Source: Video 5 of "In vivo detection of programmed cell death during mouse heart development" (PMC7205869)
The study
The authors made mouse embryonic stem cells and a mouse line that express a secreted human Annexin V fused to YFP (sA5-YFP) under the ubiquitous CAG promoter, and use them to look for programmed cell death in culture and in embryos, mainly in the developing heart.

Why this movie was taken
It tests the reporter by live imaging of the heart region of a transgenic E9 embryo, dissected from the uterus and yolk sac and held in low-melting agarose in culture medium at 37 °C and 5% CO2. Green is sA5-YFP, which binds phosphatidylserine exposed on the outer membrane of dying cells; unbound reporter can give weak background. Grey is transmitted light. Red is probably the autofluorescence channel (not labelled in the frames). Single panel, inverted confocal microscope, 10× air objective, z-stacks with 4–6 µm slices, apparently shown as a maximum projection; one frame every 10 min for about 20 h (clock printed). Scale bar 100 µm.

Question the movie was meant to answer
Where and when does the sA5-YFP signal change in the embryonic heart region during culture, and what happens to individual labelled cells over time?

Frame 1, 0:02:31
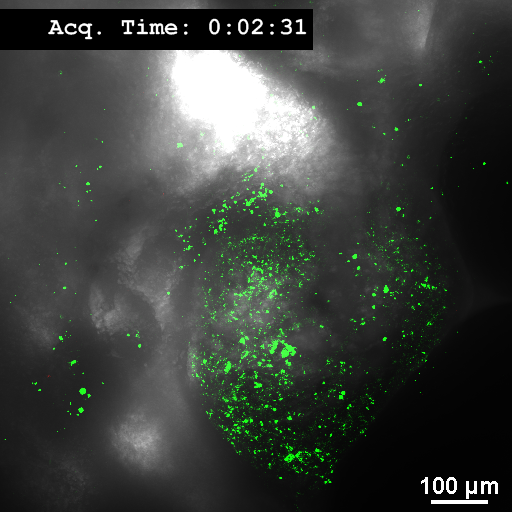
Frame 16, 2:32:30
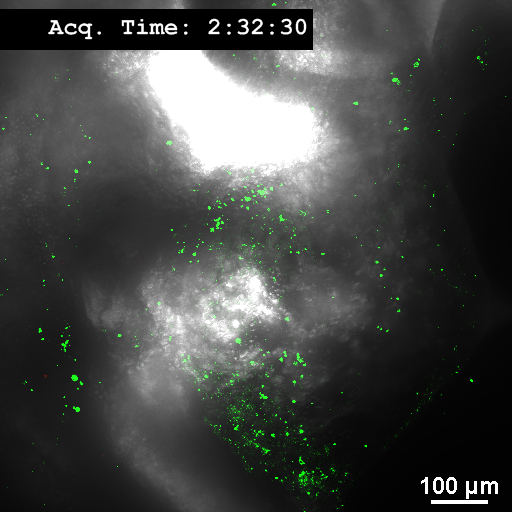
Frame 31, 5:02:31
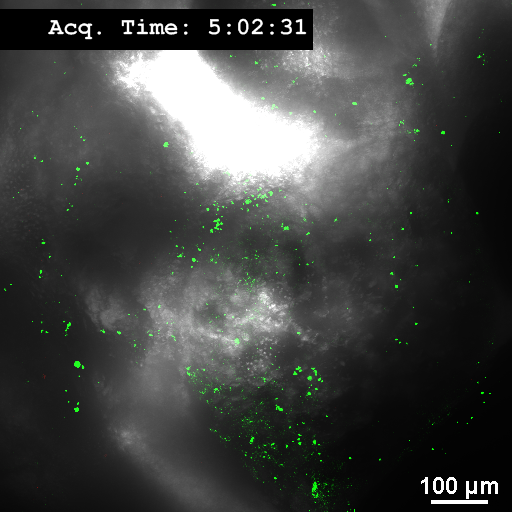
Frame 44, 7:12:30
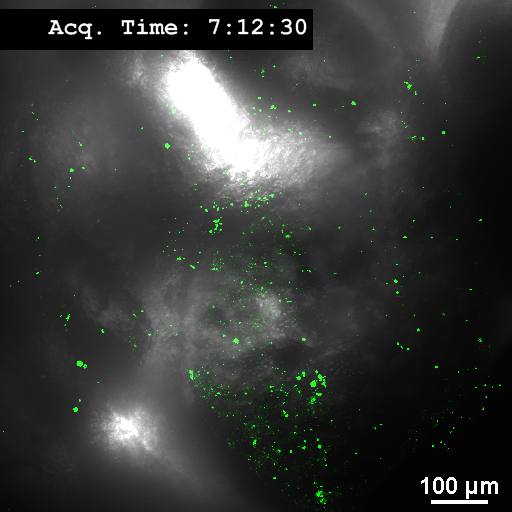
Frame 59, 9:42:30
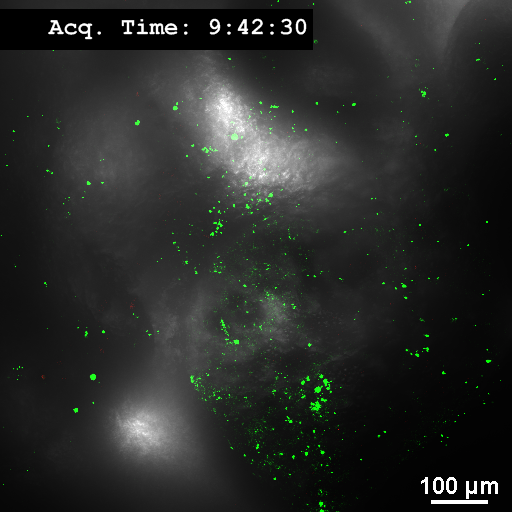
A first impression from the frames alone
Fine sA5-YFP label falls, then returns within the same heart territory. Frames: at 0:02 the heart carries dense fine puncta that end sharply at its left border, while surrounding tissue has only scattered spots. Most are lost by about 2:30 and the low point is near 6:20. From about 7 h, and clearly by 14:42 to 18:12, fine puncta again fill the central tissue and lower lobe, bounded by much the same left edge, at lower density. Inference: one tissue layer, such as myocardium or epicardium, may expose phosphatidylserine readily and reversibly under stress. Dissection, cooling or brief hypoxia could set off the first phase, and late culture stress or developmental death the second. Established knowledge: viable cells can expose phosphatidylserine reversibly, so not every punctum need be a death. Depth changes and fading transmitted light may add to the apparent regain.

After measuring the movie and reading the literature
Heart death-marker speckle fades, then partly returns
In one cultured mouse embryo, bright speckles of a cell-death marker over the heart shrink to about a quarter of their starting area within five hours and later return to about 40%, but without depth data or marked cells the movie cannot show whether cells hid the marker's target or the heart simply moved.

What cannot be tested comes first. There is one unstarved heart (n = 1), no z-stack, no lineage or permeability marker, and no cell followed through loss and regain (0 of N). The cause is therefore open.

What is seen is sound. At the first frame the heart carries dense sA5-YFP speckle that persists between frames (correlation 0.83-0.85 in central and lower heart). Its area falls to 0.25 of the start by about 5 h, at every threshold tried, and by the same fourfold in a box moved with the lower lobe. In the main heart this is mostly dimming: bright peaks go from 248 to 69 and back to 164, while dim peaks go only from 282 to 214 to 230. On the right, bright and dim peaks both disappear. Flanks keep at least 0.84 of their area for six hours, although they later decline to about half. The heart then regains to 0.41 of its start. Its late left edge matches the early one in 4 of 6 row bands.

The idea of one tissue layer reversibly exposing phosphatidylserine is neither shown nor excluded. Early and late spot patterns match at or only slightly above chance in 3 of 3 heart boxes. The lobe shifts by 25-28 pixels on each axis in six hours, so depth may also have changed. Dim flank spots fade individually at least as fast as heart spots, which keeps bleaching alive for part of the fall. The regain starts with a rise near 6:20-6:40 that ranks first of 92 in the whole heart and coincides with a transmitted-light change, but it is only about 9%, and centre and upper strip rank 6 and 8. Most of the regain is therefore unexplained by that step. Beating and display masking are not supported as the main cause.

The best account is label present at the first frame that dims over hours, followed by slower new or brighter label, with an unknown share from depth. The paper states an increase over 20 h; its Fig. S7a starts at 0:52 and its trace comes from a small outflow-tract box. Fig. 5 shows label in the E9.5 ventricle in sections, so starting label is not itself surprising. The nearest opened paper, PMC6170572, already describes heart cells losing surface phosphatidylserine after stress. What is new is a qualification to this movie: heart label is near its highest at the first frame. The original z-stacks would decide between loss and depth.

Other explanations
A. Depth or shape change explains most of both phases (~35%). For: 25-28 px per-axis lobe shift in 6 h, right label lost as that edge moves out. Against: moved box still falls 4-fold (but that corrects only sideways motion); the transmitted-light spot does not follow heart label (Spearman 0.08; 0.24 in the first 55 frames); lower-right pattern still matches at 6 h (0.57; chance 95% 0.30 measured at another lag), though lower-left 0.30 lies near chance.
B. Same cells expose, hide and re-expose phosphatidylserine (~10%). For: dim peaks persist while bright ones fall and return. Against: 0 of N cells followed through the cycle; first-to-late match 0.21 lower-left (frames 1-111; chance 95% 0.17, max 0.28), 0.41 lower-right (0.30, max 0.41), 0.37 centre (0.30, max 0.36): marginal in all 3, driven possibly by bright spots.
C. Bleaching as main cause (~10%). For: dim flank spots fade individually; flanks decline to about half by 14-17 h. Against: heart regains under the same light; flank area holds in the first 6 h.
D. Beating. Not supported as main cause: frame-to-frame correlation in centre, lower and upper heart is 0.82-0.92 in frames 1-5, right 0.76-0.78; no horizontal streaking.
E. Fading transmitted light unmasking green: rejected for centre and lower lobe, possible in the upper strip, where 30-35% of pixels were too bright at the low point.
F. Membrane depolarisation raises Annexin V binding about 1.4-fold in Jurkat cells: too small alone, untested here.

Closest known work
Nearest opened: PMC6170572 (passages), anastasis review: recovering cells keep surface phosphatidylserine only a few hours; rat neonatal and HL1 cardiac cells recover; cites Kenis 2010 (not opened) for annexin-labelled rabbit and mouse cardiomyocytes recovering after transient ischaemia. Same: annexin label on heart cells lost over hours. Differs: defined insult and followed cells; no embryo heart, no later regain.
PMC7205869 (opened): same recording; reports increase and local appearance/disappearance, not the fall. What is left as new is only the time course in this one embryo.
PMC3610303 (passages): cites reversible exposure in viable cells and ischaemic heart; a tracer study.
PMC2653547 (passages): membrane voltage changes Annexin V binding.
PMC8394350 (not opened; abstract): secreted annexin-YFP zebrafish with heart marker. PMC5967302 (not opened; abstract): transient exposure in fusing myoblasts.

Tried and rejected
Beating, transmitted-light masking in centre and lower lobe, sideways motion as sole cause. Transmitted-light spot as a whole-movie proxy: Spearman 0.08. Forward tracking of first-frame heart spots gave the same curve as random positions in the heart, because spots are dense: no identity evidence. Backward tracking of late spots (n=193): 0.81 present 8 h earlier v 0.58 for random positions; greedy search, weak. The optical-step idea was narrowed after the all-transition test: about 9% in size. An earlier statement that flanks never fall below 0.72 held only for the first 8 h and is corrected here.

